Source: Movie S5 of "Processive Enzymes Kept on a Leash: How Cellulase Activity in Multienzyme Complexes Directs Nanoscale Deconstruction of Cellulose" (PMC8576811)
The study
The authors use real-time atomic force microscopy (AFM) to watch cellulase systems act on single bacterial cellulose fibres, comparing enzymes assembled on a scaffold protein (the cellulosome) with enzymes that are free in solution. Fibres are bundles of twisted fibrils from Acetobacter xylinum, released by ultrasonication and adsorbed on flat graphite in liquid. No cells are filmed.

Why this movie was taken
It tests the cellulosome of Clostridium thermocellum after its enzyme subunits were dissociated from the scaffold protein, giving a mixture of dispersed enzymes. Single panel, AFM height image. False colour reports height only, not chemical identity: dark blue is low, then grey-blue, orange and white for the highest; the colour bar is marked 17 nm. The printed clock, read as h:min:s, runs from 00:00:00 to 01:11:23. Scale bar 200 nm.

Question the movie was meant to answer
Does the fibre's height, width or shape change over time with the disassembled enzymes, and if so, where and in what pattern?

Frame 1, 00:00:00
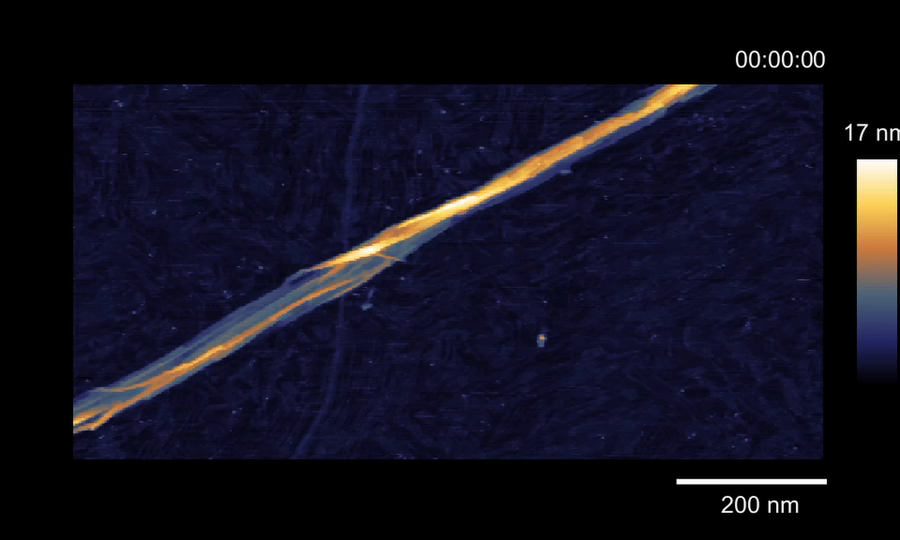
The substrate is a bacterial cellulose fibre, a bundle of fibrils in which β-1,4-glucan chains pack into hydrogen-bonded crystals, so an enzyme can reach only chains at exposed surfaces, ends or defects. In C. thermocellum, the scaffold protein CipA holds endoglucanases, which cut within chains, beside processive exoglucanases such as Cel48S, which run along chains releasing cellobiose, and its binding module anchors the whole set to cellulose. Here those enzymes have been separated from the scaffold, so each must find the fibre and cooperate by diffusion. The experiment asks whether they still erode it, which would appear as lost height, narrowing, or fibrils peeling apart.

At time zero the fibre is continuous and appears undegraded. Along one half its fibrils are wound into a compact, tall ridge, reaching near the top of the 17 nm scale at the crest. Beyond a twist mid-fibre, the bundle flattens into a broader, lower ribbon with separate raised strands and a few loose ends, probably from twisting or ultrasonication. These offer plausible entry points for enzymes. No enzyme can be identified on the fibre. Small specks on the graphite and one taller particle could be adsorbed protein or cellulose debris, because height alone cannot distinguish them.

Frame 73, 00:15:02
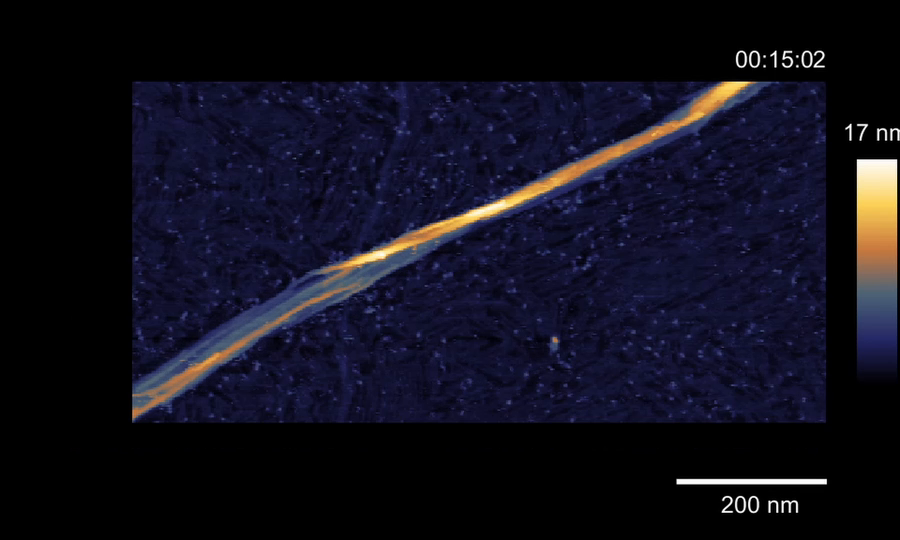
Protein from the dispersed enzyme mixture is probably settling on the graphite, while most of the cellulose shows no clear erosion. Small, low particles are sparse for the first seven minutes, become more frequent by about 8 minutes, and by 12–15 minutes are roughly three times as numerous, although they still cover only about 4% of the surface. Their build-up while the fibre keeps most of its mass favours adsorbing enzymes over cellulose debris, though height cannot identify them. They also show that graphite can compete with cellulose for protein, and do not prove that catalysis is under way.

The fibre keeps its tall crests, about 14 nm above the graphite, its twist and the strands of its flatter half. One thin raised strand is an exception: it runs obliquely from the ridge across the ribbon to the edge at the twist, is distinct at 00:01:45, fainter by 00:07:55 and gone from 00:12:19 onwards. Enzymes may have digested this exposed strand, but it may also have settled or been moved by the tip, and the loss falls in a gap of more than four minutes. The compact half looks slimmer and more bent only in the last scan, which drift could explain, so it is not yet evidence of degradation.

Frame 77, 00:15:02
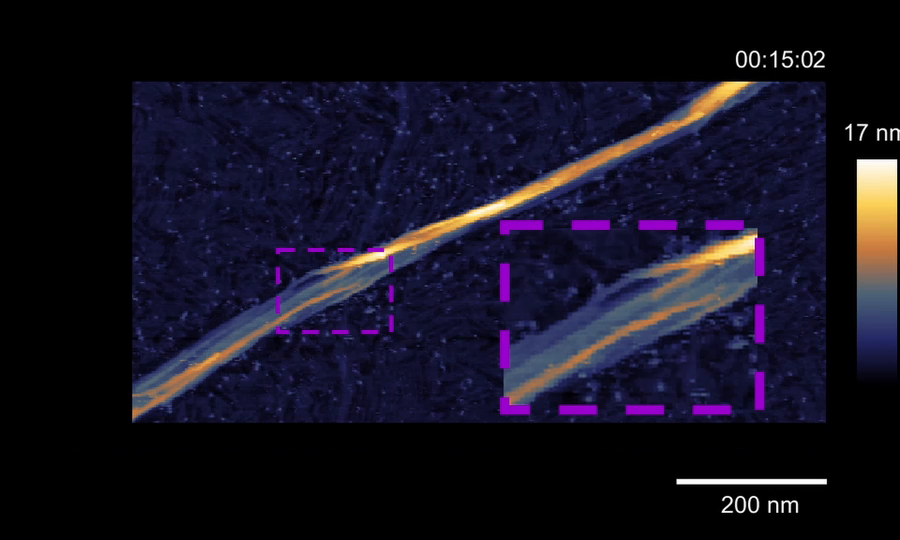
No time passes here: the clock holds at 00:15:02 while the authors enlarge the twist, so the cellulose has not changed. The enlargement shows how the fibre is organised where its compact half opens into the ribbon. The tall ridge divides into strands of different heights: a thin, low one splays along the outer edge with a narrow gap beside it, a short raised one fades into the ribbon, and a longer raised one runs along the ribbon's other side.

Loosened packing like this probably exposes more chain surfaces, and perhaps chain ends, than the tightly wound ridge, making it a plausible place for free endo- and exoglucanases to start. The strands remain continuous over most of their visible length, with no obvious pit or cut. The low outer strand was already present at the start, on the opposite edge from the oblique strand that disappeared, so it does not account for that strand. Whether the lost strand was digested or merely displaced remains open.

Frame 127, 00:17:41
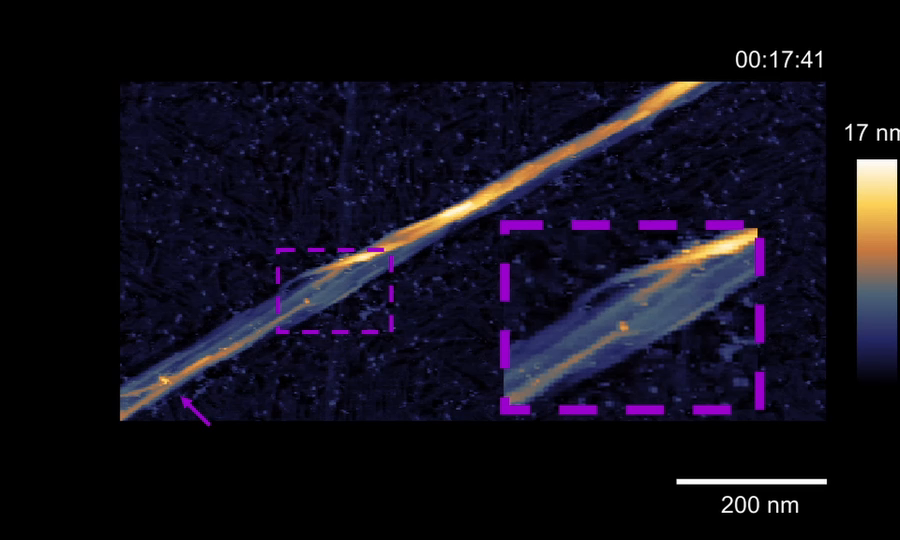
Degradation has probably begun, on one exposed fibril of the loosened ribbon rather than across the whole fibre. By 00:15:55 a tall, streaky feature sits at the twist-side end of the long raised strand. At 00:16:48 it lies roughly 50 nm farther from the twist, and the strand behind it has dropped by about 2 nm, to the level of the surrounding ribbon. The end of the raised strand has retreated by some 40–50 nm in 53 seconds, nearly 1 nm/s. By 00:17:41 the end has gone no farther. A smaller spot now stands on it, and a new tall spot has appeared at the arrow, farther along the ribbon.

This pattern suggests enzymes gathered at a receding fibril end, with endoglucanases perhaps making ends that processive exoglucanases follow. The streaks imply movement between scan lines, but a loose, frayed cellulose end pushed by the tip could look similar. With about 53 seconds between images, the arrowed spot cannot be traced to the first.

The compact ridge keeps its height, and it has straightened, so its earlier bend was not erosion.

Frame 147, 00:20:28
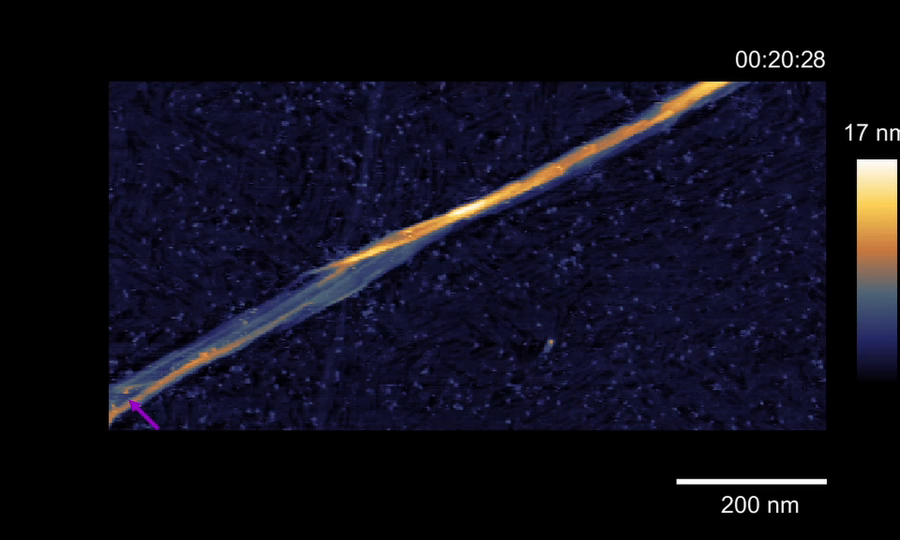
The dispersed enzymes probably continue to erode individual raised fibrils in the ribbon, while the bundle as a whole keeps most of its mass. The tall spot marked by the authors' arrow now lies roughly 60 nm farther from the twist, after allowing for drift. The branch it sat on has dropped towards the height of the surrounding ribbon where the spot was, whereas the neighbouring strand stays raised. A lowered track behind an advancing spot fits enzymes working at a receding fibril end. If this is the same spot, its average rate is about 0.4 nm/s, though a frayed end or a second cluster could look alike.

Nearer the twist, the long raised strand ends about where it did at 00:17:41, and the spot on that end has gone. The strand itself is lower, by about 0.6 nm on average over the next 90 nm or so. Loss from its upper surface fits better than further shortening, although a change this small is close to the variation between scans. The compact ridge stays tall, with a few small bumps that could be bound protein. The tall particle on the graphite lay behind the inset before, so it need not be a newly released fragment.

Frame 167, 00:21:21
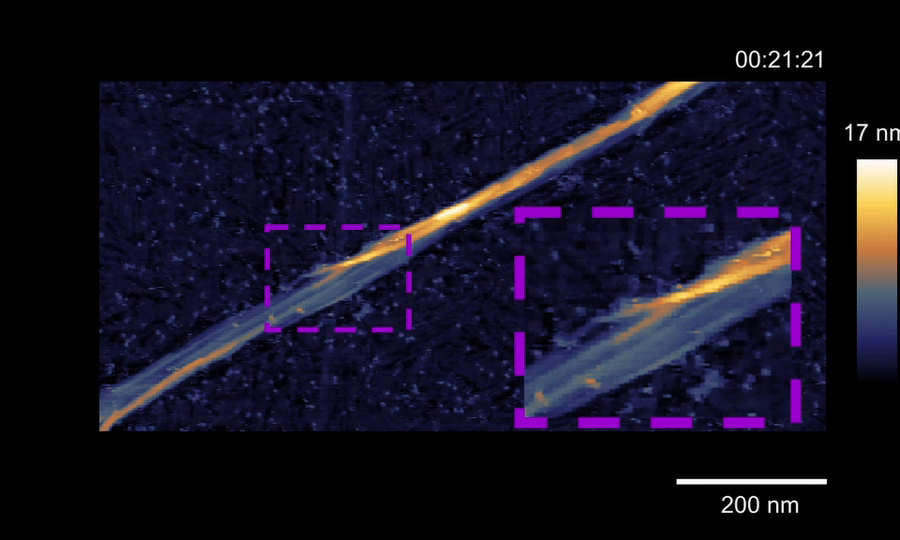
The dispersed enzymes have probably shortened the long raised strand of the ribbon again. Its twist-side end, which had stayed in place since 00:16:48, now lies roughly 50 nm farther from the twist than 53 seconds ago, a rate near 1 nm/s. Two compact tall spots, roughly 40 nm apart, have appeared there: one close to the new end and one on the lowered track that the strand has just left. They are probably bound enzyme clusters, or frayed fibril pieces lifted by cutting. A spot at a receding end repeats the pattern at 00:15:55–00:16:48, but one image cannot show whether the spots moved.

The spot the authors arrowed earlier is no longer visible. It lay close to the edge of the scan, so it may have moved out of view or detached, and its rate cannot be checked.

At the twist, the enlargement shows the low outer strand as ragged and patchy, which fits local trimming but also displacement by the tip. The crest remains tall and the ribbon keeps its width. The ridge segment beside the twist is about 2 nm lower than at the start, so it may be losing surface fibrils too.

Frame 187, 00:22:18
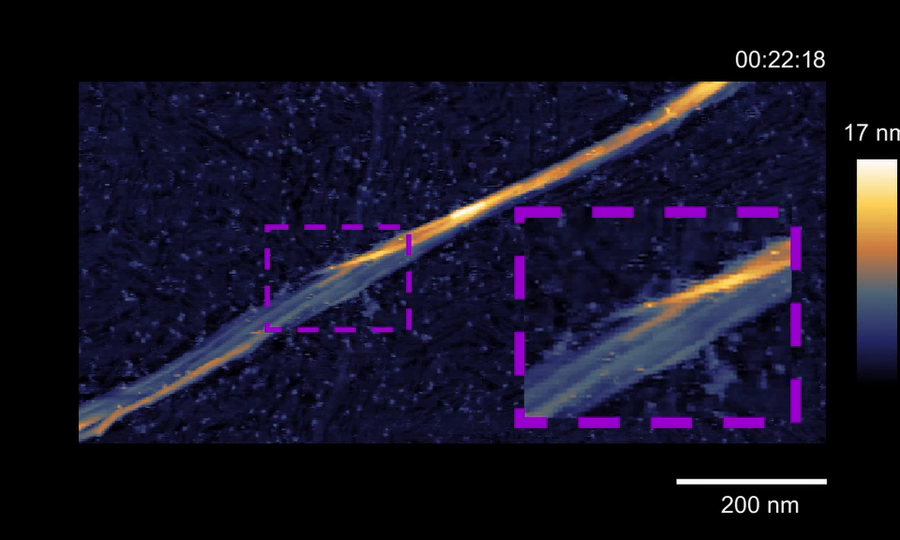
The dispersed enzymes are probably binding and leaving at short-lived sites, because both tall spots on the ribbon near the twist are no longer distinct 57 seconds later. The track they stood on stays low and its raised layer does not return, which fits lasting removal of the strand there better than a frayed end that lifted and settled. The shortened strand's end has not clearly gone farther, so retreat seems to come in bursts separated by pauses.

Small bumps now stand along the compact ridge, at two or more places between its crest and the distant kink, while the bump at the kink persists. They are probably newly bound protein on tightly packed cellulose, but the ridge stays tall and continuous, so binding there has not produced detectable loss.

Farther along the ribbon, a slightly shifted view shows the raised strands dividing, with no distinct tall spot. That gives no support for simple exit of the arrowed spot, although it could still lie farther out. The fibre's apparent lengthening is probably scan drift.

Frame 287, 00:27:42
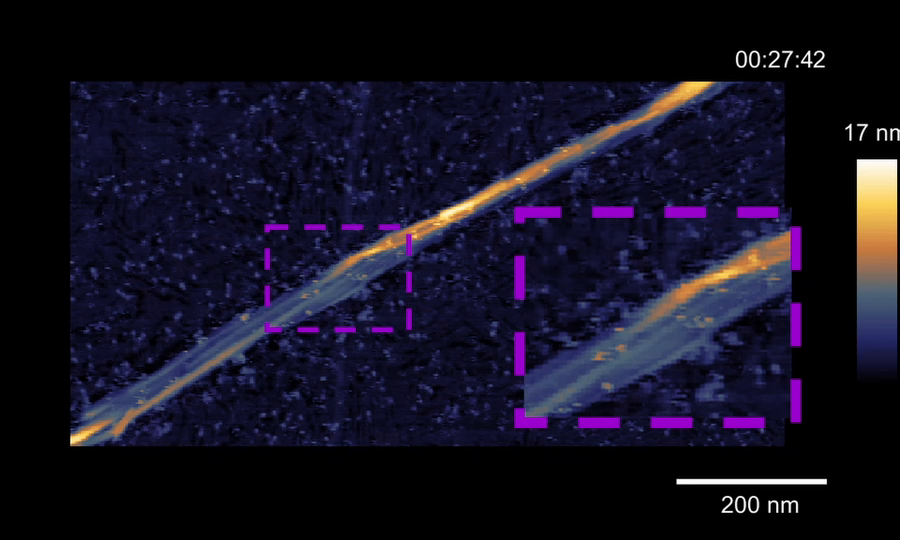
The dispersed enzymes are probably shortening one raised branch where the compact ridge opens into the ribbon. At 00:22:18 the ridge forked there into an outer branch ending in a small tall spot and a second strand running into the ribbon. The outer branch becomes frayed by 00:23:11 and by 00:25:57 is a stub with a tall spot at its tip. By 00:26:50 it is no longer distinct, and the ridge runs smoothly into the second strand. Measured from the crest, the end retreats roughly 25–40 nm towards the compact ridge, about 0.1 nm/s. Exoglucanases working inward from a free end would fit this, but the branch could also have settled against its neighbour.

Small tall spots reappear on the ribbon beside the twist, several by 00:27:42, probably freshly bound enzymes or lifted fibril ends. Bumps on the compact ridge change between scans without lasting gaps. The bundle as a whole stays continuous and keeps most of its height and width, so any loss remains local.

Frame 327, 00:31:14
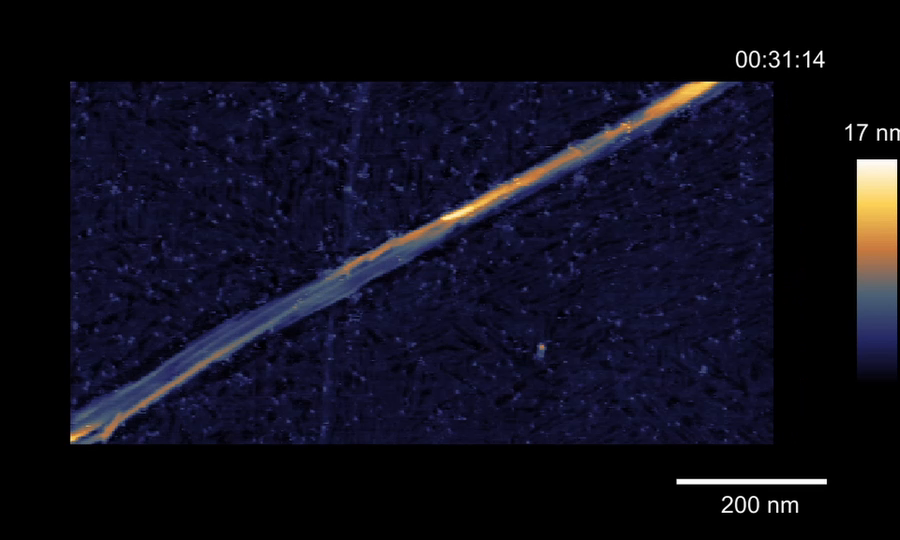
The dispersed enzymes are now probably stripping the tall ridge segment between the crest and the twist, while they still bind the ribbon in brief episodes. At 00:29:28 the spots seen beside the twist have been replaced by others: a tall one on the ridge just before it opens out, and a short row along a ribbon strand farther out. By 00:31:14 nearly all are gone and the ribbon strands run smooth and unbroken. Enzymes that bind and leave within a scan or two would look like this, as would loose fibril ends that lift and settle.

The ridge segment near the twist has fallen from about 9.6 to 7.8 nm above the graphite; it stood near 13.6 nm at the start and about 11 nm at 00:26:50. It also looks narrower, with more low ribbon beside it. Specks on the graphite look smaller and sparser too, so a sharper tip probably adds to the narrowing. It cannot explain the lost height, because the distant kink and the tall graphite particle keep theirs. Exoglucanases removing outer chains, perhaps after endoglucanase cuts, would fit. The crest is only slightly lower, and the raised ridge still ends near the same place at the twist.

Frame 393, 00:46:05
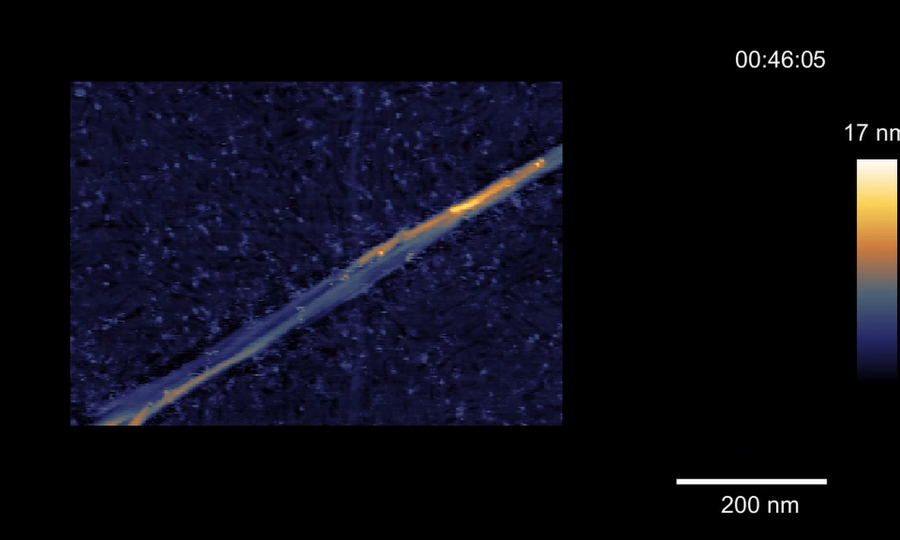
The dispersed enzymes are now probably thinning the compact ridge, on the stretch between its crest and the distant kink. A raised fibril layer there, already uneven at 00:31:14, fades by 00:34:17 and gives way by 00:36:03–00:41:41 to a low, continuous ribbon, about 2 nm lower. The raised layer on the crest side shortens from about 180 to 130 nm within five minutes, roughly 0.2 nm/s, then changes little, and it now ends in a small tall spot. Exoglucanases digesting outer chains from newly exposed ends would fit, perhaps after cuts by endoglucanases. The loss lasts through several scans without obvious widening, which argues against brief unbinding or simple flattening, although the tip could have displaced a loosened fibril.

This stretch carried bumps at 00:22:18, so my view that binding there left the ridge intact no longer holds. Next to the kink a lower neck has formed by 00:43:26. The crest is losing height too, slowly, from about 13.5 to 12 nm, while the kink and the graphite particle keep theirs as long as they are in view. In the ribbon, the secondary strands beside the main raised one fade. The authors circled a tall spot beside the far ribbon at 00:41:41, but it is not distinct now, so it was probably transient. The current scan excludes the kink and most of the thinned stretch.

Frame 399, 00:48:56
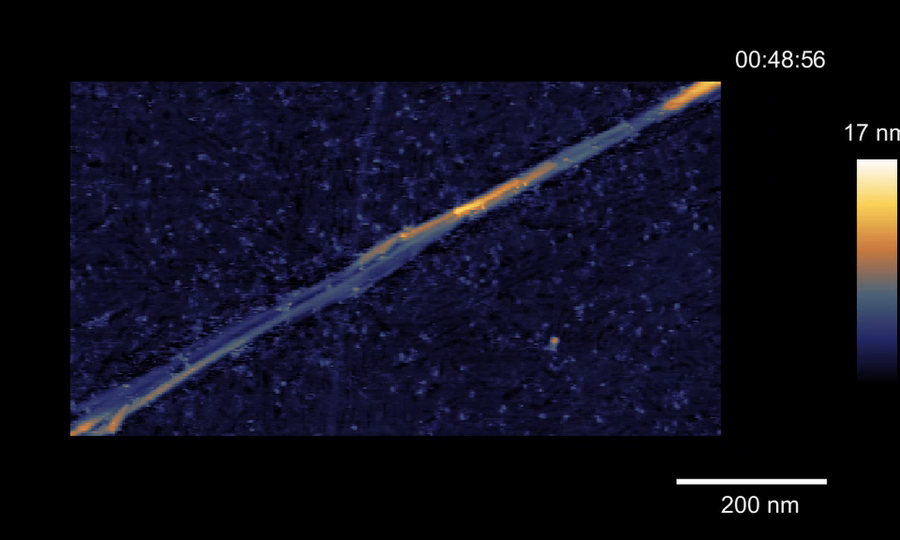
The layer left by the thinning has stopped receding, while the loss beside it persists. With the scan widened again, the low ribbon between the crest-side layer and the tall kink is back in view, roughly 160 nm long and still continuous. Its persistence fits removal of a fibril layer better than a brief rearrangement. Next to the kink, the lower neck is about 45 nm long and perhaps half a nanometre lower than at 00:43:26, so a little more cellulose may be gone there.

The crest-side layer remains about 130–150 nm long, so its end has not measurably retreated. The tall spot at its tip has gone, and small bumps dot the layer and the low ribbon instead. Enzymes probably left that end and bound elsewhere, but a frayed tip could also have settled or been trimmed. Thus a tall spot at an end need not mark a processive front.

The ridge still ends near the same place at the twist. The crest is still the highest part of the middle of the fibre, close to the 12 nm of the previous scan.

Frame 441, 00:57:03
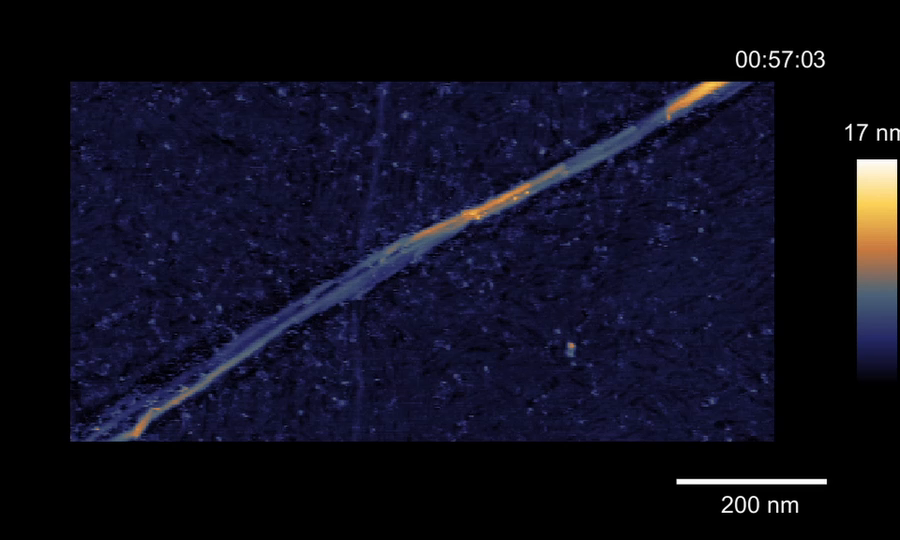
The dispersed enzymes are probably still lowering the crest, which has been losing height for some time. It falls step by step, from about 11.8 nm at 00:48:56 to 10.8 nm at 00:52:43, 10.0 nm at 00:54:50 and 9.6 nm at 00:57:03. The distant kink loses less, and the particle on the graphite keeps its height, so a change in height scaling is unlikely.

On the twist side, the ridge fades over several scans: its tall part now reaches only about 80 nm from the crest instead of roughly 130 nm, leaving a lower strand. On the other side, the layer's end again hardly retreats, but its outer part becomes slimmer and about 1 nm lower. Stripping of outer fibrils from the ridge, perhaps after endoglucanase cuts, fits better than one processive front, although partial untwisting could also lower a crest.

The neck beside the kink stays about 50 nm long. At the far ribbon the outer strand thins between 00:52:43 and 00:56:34, opening a gap beside the raised strand, and one tall branch at the fork drops as well, though that lies at the scan edge. The fibre remains continuous.

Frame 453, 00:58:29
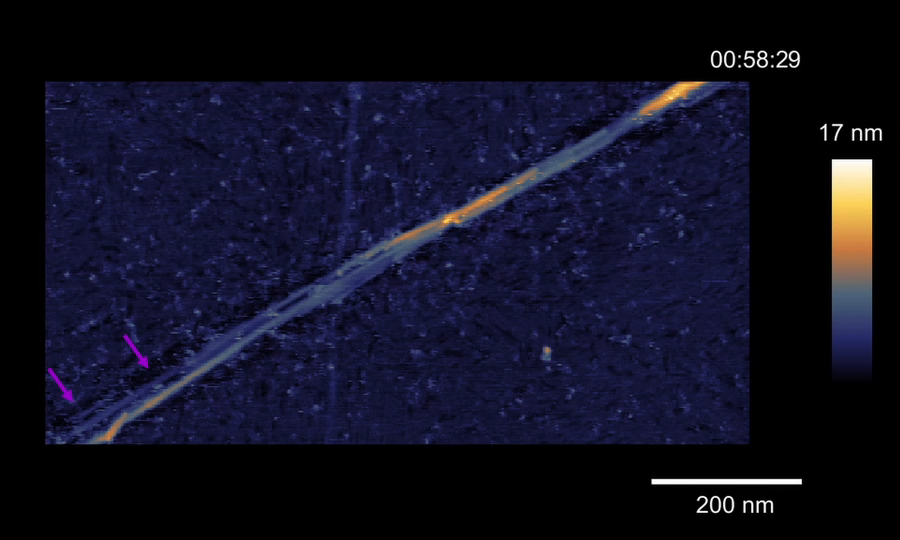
The dispersed enzymes cause no clear new loss in these 86 seconds, at the far ribbon or elsewhere. The authors' two arrows bracket roughly 110 nm of the far ribbon's outer edge. At 00:57:03 the outer strand there was patchy, perhaps with protein bound on it; by 00:58:29 it is a thin, clean line with a dark gap separating it from the raised strand. Its height, about 2 nm, has not changed, and the gap was already opening at 00:56:34, so the thinning came before this interval. Lateral loss of exposed fibrils at a loosened edge would fit that thinning. So would the strand splaying away or lying flatter on the graphite, and the site sits at the scan edge. The raised strand beside it, including its tall bend, is retained.

The ridge's tall part still reaches about 80 nm from the crest on the twist side, and the layer on the other side remains about 130 nm long. A small tall spot appears on the ribbon at 00:57:32 and is gone by 00:58:29, which fits another brief binding episode. Erosion therefore still looks local and intermittent, and the fibre remains continuous.

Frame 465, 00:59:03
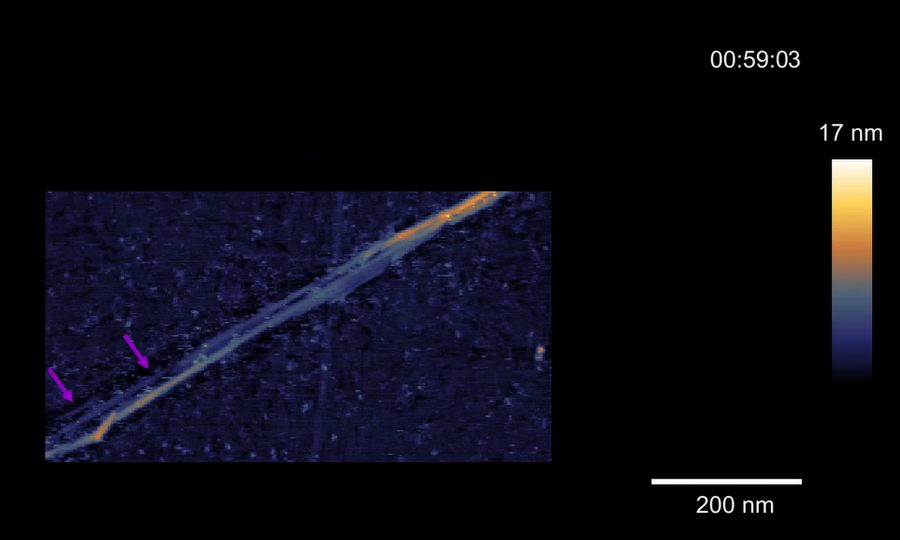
The thinned outer edge of the far ribbon holds its shape over these 34 seconds, so the dispersed enzymes have caused no further clear loss there. A smaller scan taken at a slightly shifted position shows the same thin, low strand between the arrows and the same gap beside the raised strand. That makes a one-scan artefact at the image edge less likely, but a strand that has splayed and now lies on the graphite would look just as stable as one narrowed by digestion.

The raised strand is now visible through its tall bend and beyond it, where it continues as lower, unbroken ribbon. Small bumps on the ribbon just twistward of the arrows may be newly bound enzymes. The ridge's tall part still reaches about 80 nm from the crest on the twist side. The kink and the thinned stretch beside it lie mostly outside this scan, so they cannot be judged here.

